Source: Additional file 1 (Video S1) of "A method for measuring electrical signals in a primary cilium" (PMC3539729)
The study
The authors develop a way to make electrical recordings from single primary cilia, thin processes about 0.2 µm wide. They grow mIMCD-3 cells (mouse kidney inner medullary collecting duct epithelium) on small glass-coated beads (39 to 97 µm in diameter, mean 63 µm) that are free to move in the recording chamber.

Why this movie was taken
It illustrates the handling step of the method. After a title card, it shows six examples in turn, each a bead covered with a confluent layer of live, untreated cells, with a glass recording micropipette beside it. Imaging is phase contrast with no dye or fluorescent marker; gamma and contrast were increased afterwards. In the method, the pipette tip is placed near the distal end of a cilium at least 10 µm long, suction is applied, and the pipette may be moved back and forth perpendicular to its length as a test. Some cilia have a small enlargement, usually at the tip. Frame interval, playback speed and scale are not stated.

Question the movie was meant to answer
What happens to the cilium and the bead when the pipette applies suction and is moved?

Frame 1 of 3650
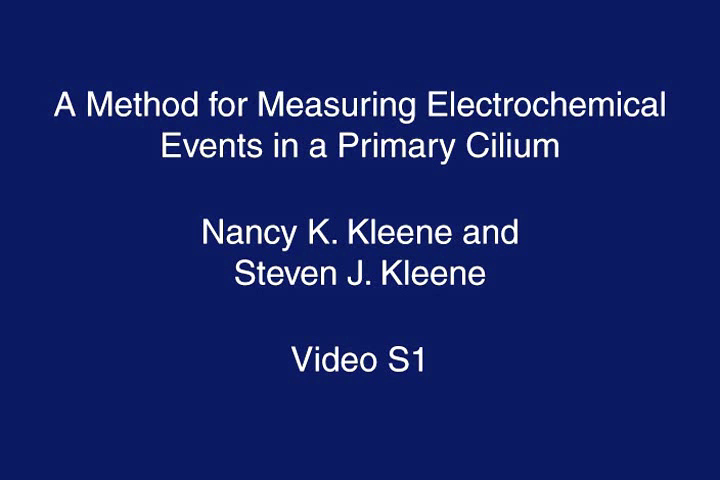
Kidney collecting-duct epithelial cells (mIMCD-3) are the system here, grown as a confluent sheet over small, free-moving beads. In such epithelia, each polarised cell that has left the division cycle typically builds one primary cilium on its apical surface. A basal body, derived from the mother centriole, anchors a microtubule axoneme of nine doublets, usually without the central pair and dynein arms that drive beating, so the cilium bends passively. The ciliary membrane is continuous with the plasma membrane, but a transition zone at the base restricts which proteins enter. In kidney cells it carries channels such as polycystin-2, and defects in the polycystins cause polycystic kidney disease, which is why its electrical behaviour matters.

On a curved bead, cells at the rim should point their cilia sideways into the bath, where a pipette can reach them. The experiment will ask whether suction can draw in a cilium about 0.2 µm wide, and whether the cilium and its basal anchorage can then transmit the pipette's pull to the cell and bead.

The opening frame is only the title card, so no cell, cilium or pipette is visible, and the cells' state before suction cannot yet be judged.

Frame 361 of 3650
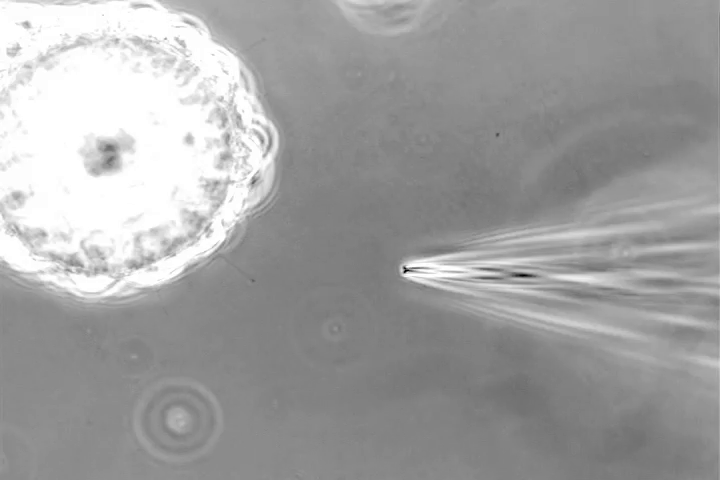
The first example shows the resting epithelium, with a collecting-duct cell presenting its primary cilium to the bath before the pipette has engaged it. The cells form a continuous layer around the bead, and their domed surfaces give the rim its scalloped outline. From the rim facing the pipette, one cell extends a thin, nearly straight cilium that ends in a dark dot, probably the kind of tip enlargement described for some of these cilia. Phase contrast cannot tell whether this is accumulated transport cargo, swollen membrane or a vesicle about to be shed. A fainter process higher on the rim may be a second cilium.

If the bead is near average size, the visible shaft is roughly 10 µm long, and its straightness fits support from an axoneme. The pipette tip is still several cilium lengths away, so the cilium shows no sign of capture; one live frame cannot reveal its motion.

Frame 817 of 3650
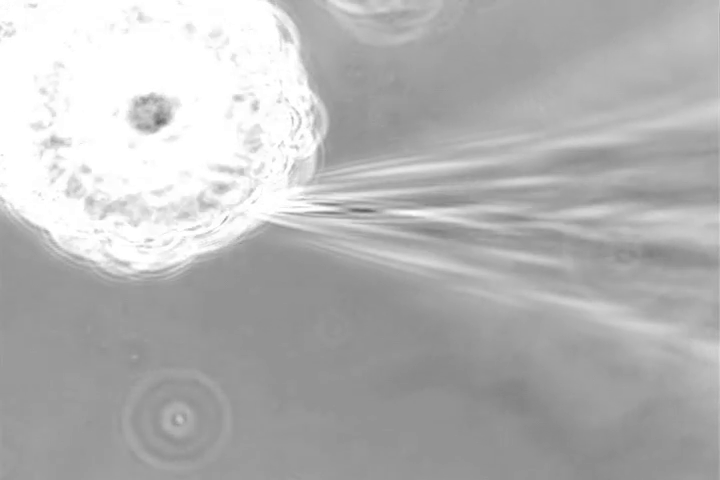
The cilium is captured and then tethers its cell, and with it the whole bead, to the pipette. Once the tip reaches the enlarged distal end, the shaft swings from its resting angle to point straight at the opening, as expected when suction draws a passive, flexible process inside. The tip is then moved sideways and back several times; the shaft slants after it at each stroke, turning close to its base, and its exposed length shortens, so much of the cilium is probably inside the pipette.

The bead starts to follow, by almost 3 µm if it is average-sized, while the shaft still visibly spans a gap wider than that. This is good evidence that the axoneme, ciliary membrane and basal anchorage carry tension into the cell, while the cell's adhesions to its neighbours and bead pass it on. The rim later closes on the mouth, where suction flow could also help.

After contact the bead shifts several micrometres more as rim, tip and background lose focus to different degrees, so it was probably tilted or lifted with the pipette. The cilium can no longer be seen, so neither its intactness nor an electrical seal is established.

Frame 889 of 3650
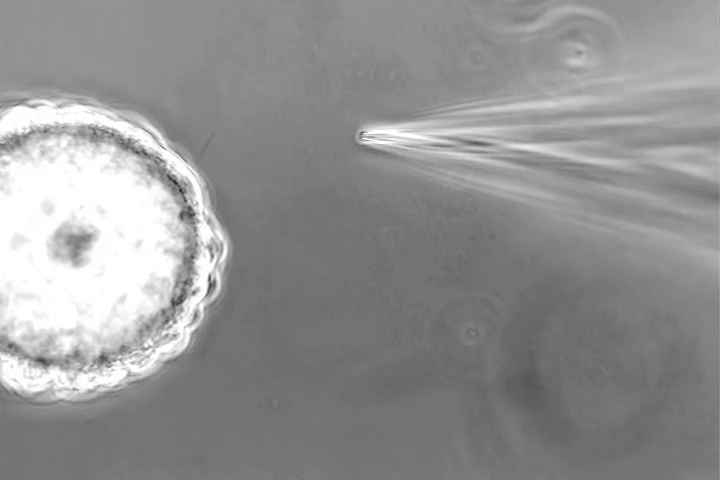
The movie moves on to a second cell, so the first cilium's fate after its cell met the glass is not shown; this is a fresh resting state, not a recovery. Here too the collecting-duct cells form a continuous, scalloped layer around the bead, and one cell on the shoulder facing the pipette projects a thin, straight primary cilium. Its straightness again fits an axoneme stiff enough to hold the shaft out when nothing pulls on it.

This cilium has no obvious tip enlargement, so it can test whether capture needs such a swelling. It leans from the local perpendicular to the rim, perhaps because its cell's apical dome is tilted. On an average-sized bead the visible part would be only about 6 to 7 µm, so some length may be hidden by the bright rim or slanted out of focus. The pipette remains several visible cilium lengths away, with no sign of capture.

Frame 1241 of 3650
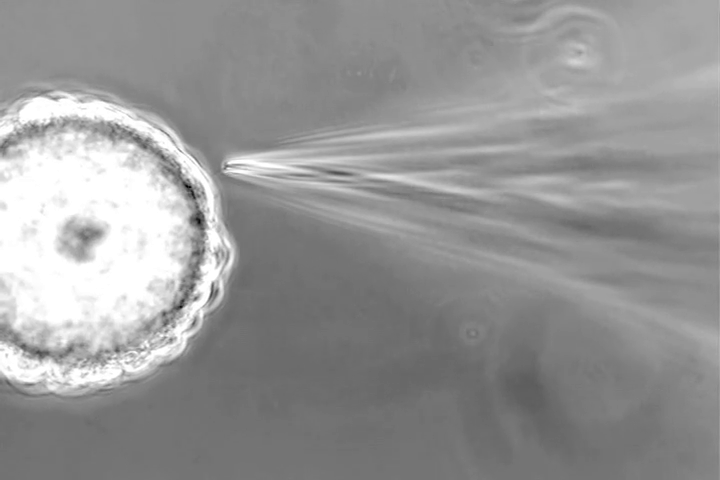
The second cilium is captured too, without any obvious tip swelling, so a swelling is not required. It holds its resting angle during the approach, then turns from its base to form a straight line to the pipette mouth, probably drawn there by suction. Its exposed shaft then shortens as the pipette advances, so the distal part probably lies inside the glass.

The shaft then behaves as a flexible link. When the tip moves sideways along the rim, the cilium slants back toward its base; when the tip returns and comes closer, the remaining shaft bows, as a thin axoneme would when its ends are brought together.

The bead barely responds to the sideways shifts, but it moves about 1 µm toward the tip and back while the shaft still spans the gap, roughly in step with a small out-and-in movement of the tip. The cilium therefore probably passes on a slight pull, and some compliance under the bead returns it. Late in the interval the bead moves 2 to 3 µm toward the pipette on an average-sized bead, as the tip backs off slightly. Tension through the basal body and cell adhesions probably pulls it, though suction flow could help. The shaft is no longer clearly visible in the narrow gap, so its intactness is uncertain.

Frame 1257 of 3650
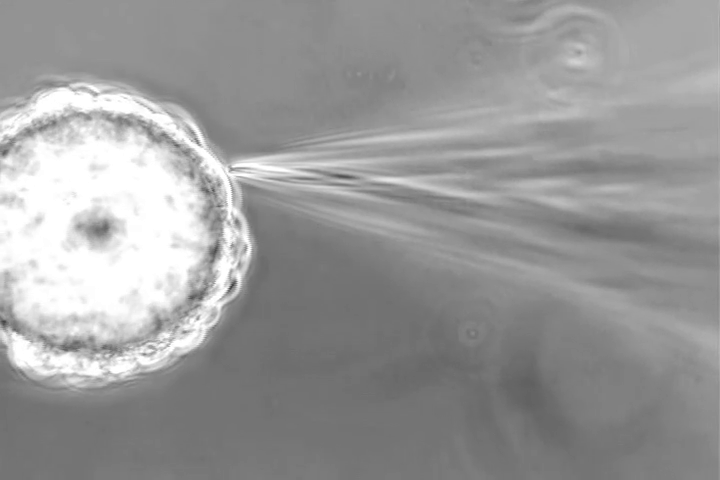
The second cell, and the bead beneath it, is now pulled against the pipette, probably because suction reels in the last exposed length of its cilium. The bead travels roughly 5 to 6 µm, if it is average-sized, while the tip backs off only 1 to 2 µm. A fixed-length tether would only have followed the tip, so the link must have shortened as well. The movement accelerates across the gap and is slowing, but has not quite stopped, as the apical surface reaches the glass.

The bead moves roughly along the line from its centre to the tip with little in-plane rotation, as expected if force enters at one rim cell and spreads through the epithelium's adhesions. The cell layer stays continuous, with no visible detachment. Its altered contrast suggests that the bead also tilted or changed height.

Suction flow may have contributed, especially near contact. The cilium cannot be resolved, so its intactness and basal anchorage remain inferred, and contact now allows the pipette to hold the cell body itself.

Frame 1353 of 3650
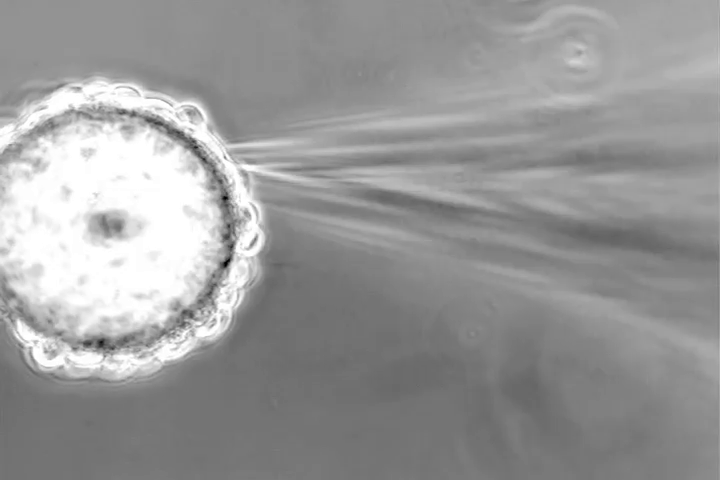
The second cell and its bead stay drawn against the pipette, so the attachment now looks like a steady hold. The bead first creeps 1 to 2 µm further toward the glass, if it is average-sized, while the tip barely moves. It then rests, as expected once the tension or suction drawing it in is balanced by the apical surface pressing on the mouth. The tip overlaps the rim, so the pipette probably meets the cell above or below the bead's equator.

Late on, the bead shifts about 2 µm again, and the rim cells appear as sharper, rounder domes while the tip blurs. Background particles soften only slightly, so a bead tilted or lifted at its held side is at least as likely as a new focal level, and neither blebbing nor rounding needs to be invoked. A thin process, probably another cell's cilium, comes into view on the rim beyond the contact. The epithelium stays continuous. No cilium is resolved at the contact, so the hold could be on the cilium, the cell membrane or both.

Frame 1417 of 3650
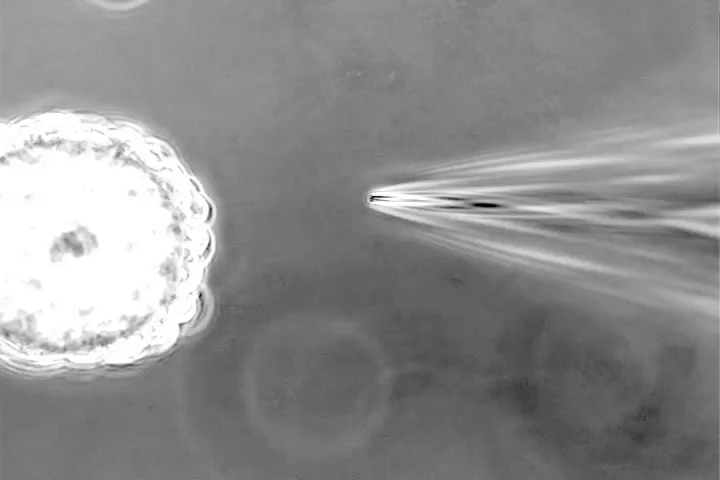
The movie moves to a third cell on another bead, so this is a new starting state, and the release of the second cell, if it happened, is not shown. The collecting-duct cells again form a continuous layer, their domed apical surfaces bulging around the rim as expected when cells joined at their borders cover a curved surface.

One cell facing the pipette carries a faint, nearly straight process, most likely its primary cilium, which stands out almost perpendicular to the rim. About 7 µm is visible if the bead is average-sized; its base is hidden by the bright rim, and a shaft about 0.2 µm wide shifts light so little that its distal end may be lost as well. No tip swelling is evident. One cell on the lower shoulder bears a paler, taller dome than its neighbours, perhaps a bleb or a cell lying at another focal level.

The pipette mouth is still some 40 µm from the rim, well beyond the visible end of the cilium, and nothing suggests that cell or bead is under load.

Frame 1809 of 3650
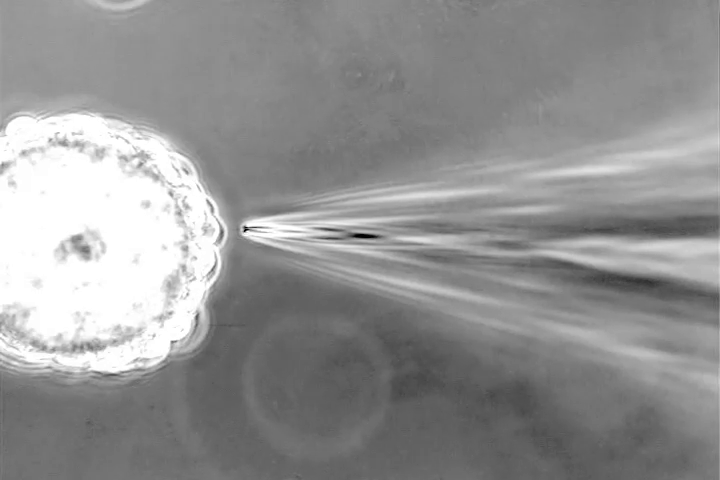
The third cell's primary cilium is captured, and its bead is starting to follow the pipette. The faint shaft facing the pipette keeps its resting angle during the fast approach, its visible length about 9 µm if the bead is average-sized, until the tip slows at its distal end. The shaft then runs straight into the mouth, turns with the tip as it moves sideways, and shortens outside the glass as the tip comes closer, as expected if suction is drawing a passive process in.

The tip is moved sideways and back by several micrometres, and the bead drifts about 2 µm toward it, with a slight shift in the direction of the tip's net sideways displacement. Because the pipette is still advancing, this is pulling, not pushing. Tension along the axoneme and membrane to the basal body and cell adhesions would explain it. By the end the gap is about 4 to 5 µm and no shaft is clearly resolved across it, so suction flow could contribute.

A second thin process on the lower shoulder, probably an uncaptured cilium, keeps its outward direction, suggesting that any pull on cilia is local to the mouth.

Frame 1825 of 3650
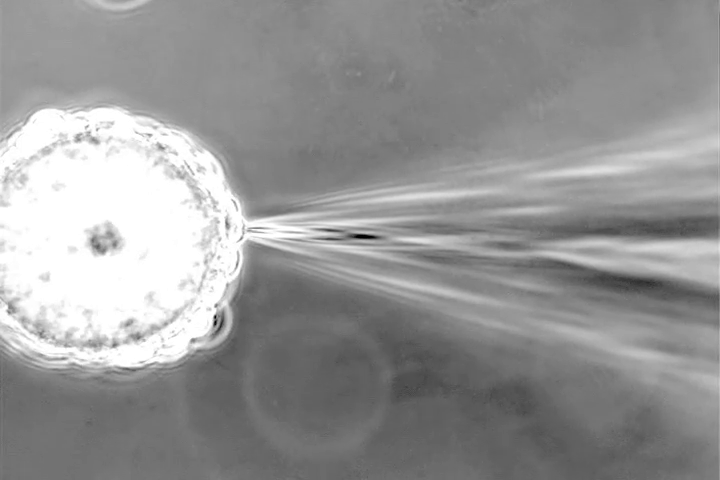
The third cell's remaining tether is probably reeled into the pipette, bringing the cell and its bead up against the mouth. This is clearer than for the second cell because the pipette stays essentially still while the bead travels about 5 to 6 µm, if it is average-sized, closing the gap. A fixed-length cilium could not draw the bead toward a stationary tip, so either the exposed shaft shortened as suction drew it in, or suction flow carried the bead.

The bead barely moves at first, closes the gap in a short burst, then rests once the apical surface meets the glass and can resist the pull. It moves roughly along the line from its centre to the tip, while changed detail in the bead and on the lower-shoulder cell suggests some roll or tilt. The uncaptured process no longer lies where it was; a similar thin process now shows further round the lower rim, pointing more steeply away from the contact, so the bead may have carried the same cilium round as it turned, or brought another into focus. The epithelium stays continuous, so its adhesions probably bear the load. The captured cilium's intactness remains unknown.

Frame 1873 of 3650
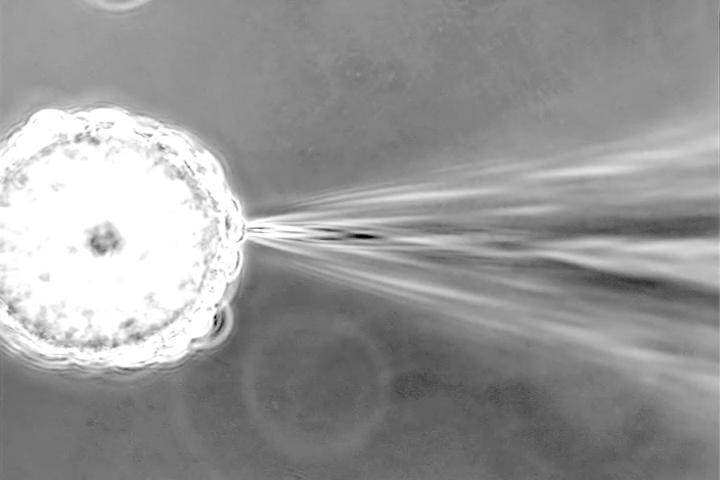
The third cell and its bead stay at rest against the pipette mouth, with no visible creep, roll or recoil; the second cell, by contrast, crept further after contact. The simplest reading is a balance in which any remaining pull from suction or the drawn-in cilium is met by the cell's apical surface, with its cortex and underlying bead resisting at the glass. Because the pipette does not move either, this stillness cannot show how strong the hold is, or whether the bead is merely resting there.

The neighbouring domes keep their outlines, and the taller dome on the lower shoulder neither grows nor retracts. The epithelium therefore shows no visible blebbing or detachment under this sustained contact, although a small membrane tongue inside the mouth would be hard to see. The cilium remains unresolved, so its intactness and any electrical seal are still unknown.

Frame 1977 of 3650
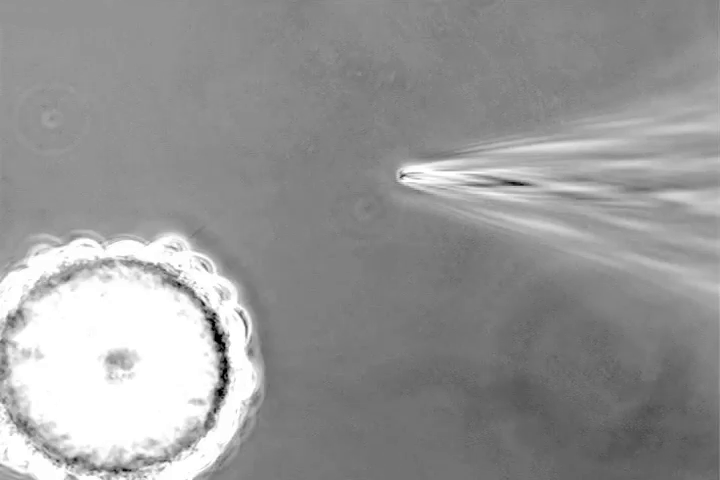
The third cell's hold ends unresolved, because the movie moves on to a fourth cell before any release. Until then the cell stays at the pipette mouth, while the bead's internal detail changes and the taller lower-shoulder cell shifts relative to the rim. The bead therefore probably tilted or rose with the pipette, as a bead held at one cell would, although refocusing accounts for some of this. The contact shows no visible gap, and the epithelium no tear, so any link survived this disturbance.

The fourth cell's epithelium is a fresh, unloaded layer of tall, rounded apical domes. From its upper shoulder a faint, straight process, probably a primary cilium, leans toward the pipette side. Its visible length is about 5 µm if the bead is average-sized; the rest may be hidden by the bright rim or out of focus. No tip swelling is evident. The pipette lies some 55 µm away, too far for capture, so the lean is probably the cilium's resting orientation.

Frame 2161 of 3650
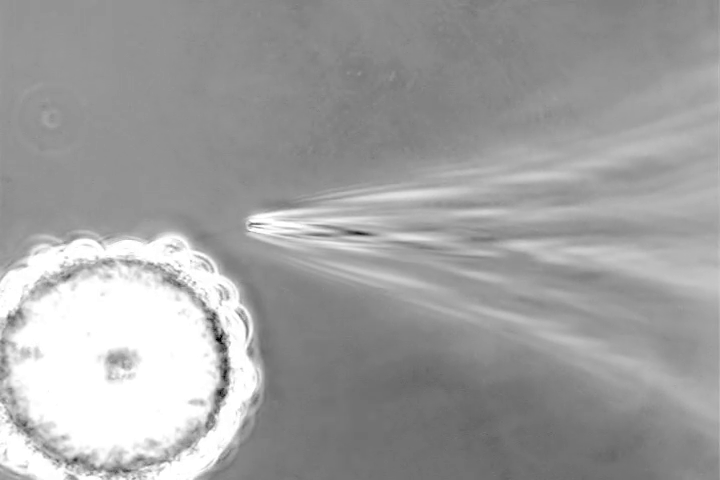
The fourth cell's primary cilium is probably captured during this interval, but it does not yet load the cell or bead. While the pipette approaches, the shaft keeps its resting slant. Once the tip is close to its distal end, the shaft swings toward the mouth as a nearly straight line, as expected if suction flow aligns a passive process and draws its end in. The visible shaft is then about 16 µm long if the bead is average-sized, so the earlier 5 µm was only part of it.

As the tip shifts slightly sideways and closer, the shaft bends in a smooth curve, its distal end lining up with the mouth. This fits a slender, elastic axoneme held at both ends but slack, though flow alone could also bend it. The bead and domes stay still, so little tension reaches the basal body. By the end, the shaft is fainter, but it can still be followed over most of the remaining gap of about 16 µm, so the cilium probably remains attached.

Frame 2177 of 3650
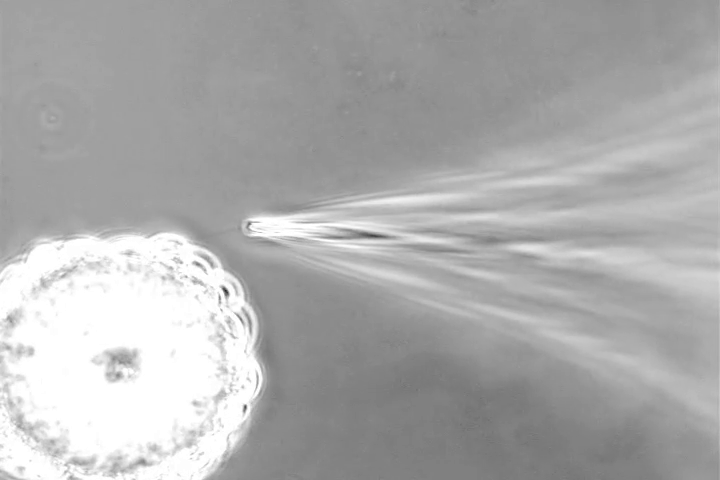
The fourth cell's cilium probably still links the cell to the pipette. As the focal plane changes, its distal part shows better and its base worse: a faint process at the mouth runs back toward the upper-shoulder cell. Roughly the outer 9 µm can be followed if the bead is average-sized, but its base is lost in the bright rim, so an unbroken connection to the basal body is inferred. This distal part is nearly straight and points into the opening, as expected if suction holds or aligns a passive axoneme.

The link still transmits little force, because the bead stays in place while the tip shifts by only about 1 µm. The sharper domes are best explained by refocusing, since debris away from the bead and the pipette change contrast too. The epithelium itself shows no clear response.

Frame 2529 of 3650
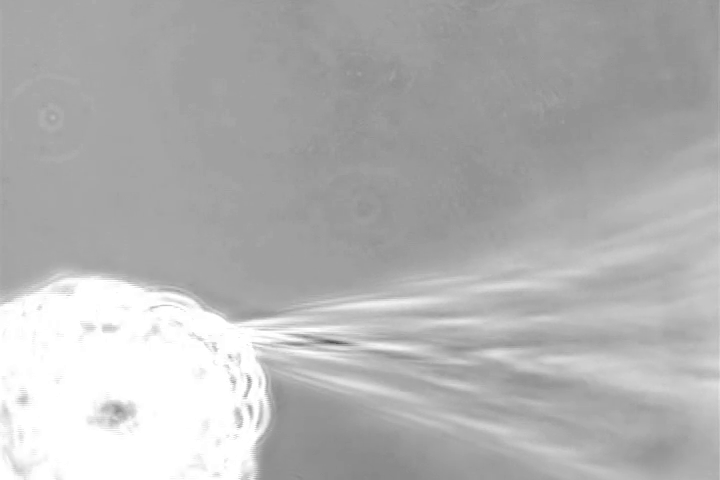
The fourth cell now takes up load and its bead becomes mobile, and this time the cilium is seen doing it. As the pipette comes closer the exposed shaft shortens, still running straight from the rim to the mouth, while the bead ignores the approach, as expected for a slack tether. When the tip then moves sideways and slightly away, the bead follows by about 2 µm, if average-sized, with the shaft still visible across a gap of some 4 to 6 µm. Following before contact suggests tension carried through the axoneme and membrane to the basal body, though suction flow could contribute.

The rim then meets the mouth, and the shaft can no longer be seen. A large sideways sweep of 20 µm or more carries the bead less than half as far, so the epithelium must roll with the pipette, slide along it, or both. When the tip partly returns, the bead hardly follows, yet contact persists; in the last frames the bead shifts again by about 3 µm and different domes show at the rim, probably more roll or tilt. Lost detail within the bead suggests tilt or lifting, with refocusing. The rim looks continuous, but the hold may now be on the cell surface, and the cilium's intactness remains unknown.

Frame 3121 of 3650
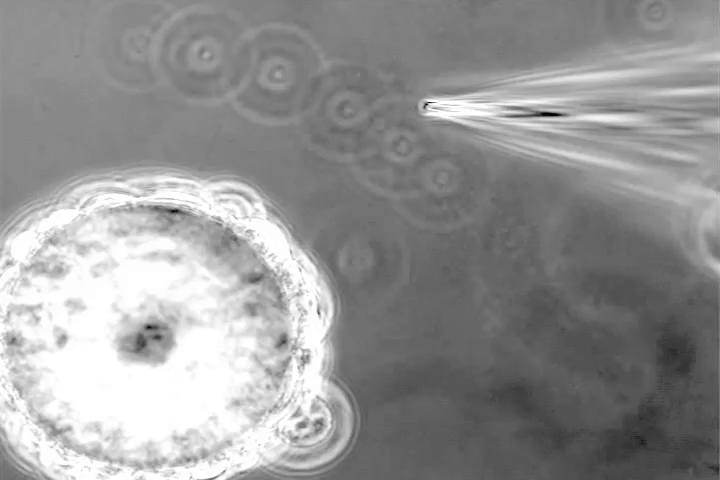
A fifth cell is captured, tested and drawn in during this interval, and a sixth bead then gives a new starting state. The fifth cell's cilium is a thin, nearly straight shaft without obvious tip swelling, at least 8 µm of it visible if the bead is average-sized. As the mouth reaches its distal end, the shaft swings into line with the opening. The tip then sweeps sideways and back by up to about 8 µm; the shaft slants after it each time while the bead stays still, as expected of a slack axoneme turning near its base. The exposed shaft shortens until it can no longer be seen. Only then does the bead move, about 3 µm toward a nearly stationary tip, so the link shortened or suction flow carried it. A further short jump puts the mouth over the rim; the bead shifts back slightly and stays in contact. No release is shown.

The sixth epithelium is an unloaded, continuous layer with low, overlapping domes. One rounder, granular cell on the lower shoulder could be mitotic, extruding, blebbing or simply side-on. From the upper rim a faint, straight process about 13 µm long, probably a primary cilium, stands almost upright. The mouth is still some 50 µm from the nearest cells, so it is uncaptured.

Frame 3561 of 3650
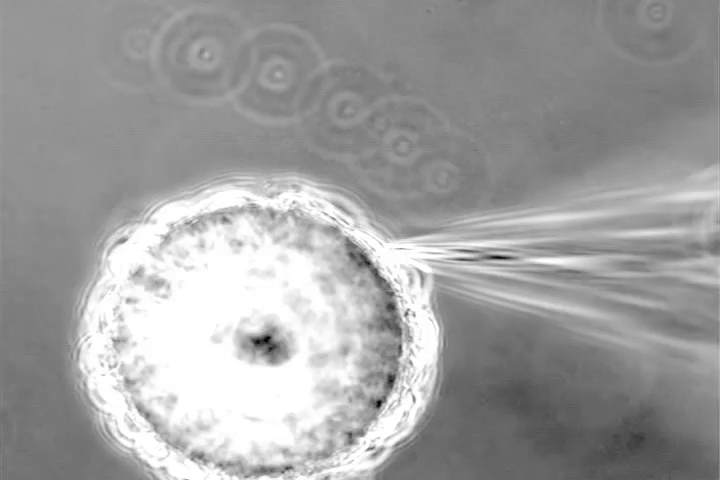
The sixth cell's cilium is captured and its bead is then towed by the retreating pipette, the strongest case of tethering so far. As the mouth nears, the upright shaft swings over toward it, until it runs straight from the upper rim into the opening. While the tip moves sideways toward the rim, the exposed shaft shortens and the bead stays still, so little load reaches the basal body. The bead then moves about 3 µm toward a nearly stationary tip, narrowing the gap to 5 to 6 µm if it is average-sized.

As the tip backs away, the bead follows almost step for step without visible contact, while background particles stay put. Suction flow could help, but a link through axoneme, basal body and cell adhesions better explains this matched movement. The shaft is no longer resolved during the tow. The last gap closes in a short burst, probably as suction draws in more cilium; the bead has by then travelled roughly 25 µm.

The bead also rolls in the direction expected from an off-centre pull at one cell. The rounded lower-shoulder cell turns with the rim until it leaves view, so it remained attached at least until then. The visible epithelium stays continuous, although the pipette may now hold the cell surface rather than the cilium.

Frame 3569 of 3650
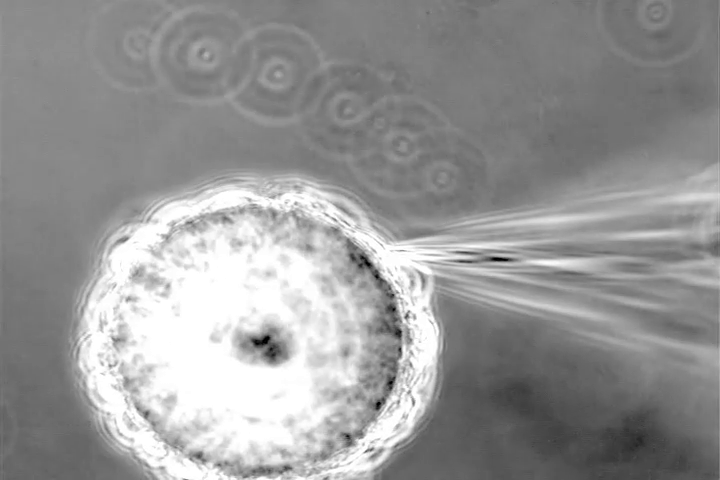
The towed epithelium and its bead have come to rest against the pipette. The rim cell on the upper shoulder stays at the mouth, with no visible creep, roll or recoil. The simplest reading is that any pull from suction or a drawn-in cilium is now balanced by the cell's apical surface and the underlying bead pressing on the glass, as proposed for the third cell. Because the pipette is also still, and only a few frames have passed, this rest cannot show how strong the hold is or whether it falls on the cilium, the cell membrane or both.

The neighbouring domes keep their outlines and the visible layer stays continuous, so sustained contact provokes no obvious blebbing or detachment. The slight darkening within the bead is probably a small change in focus or illumination, since contrast away from the cells changes too. The cilium remains unresolved.

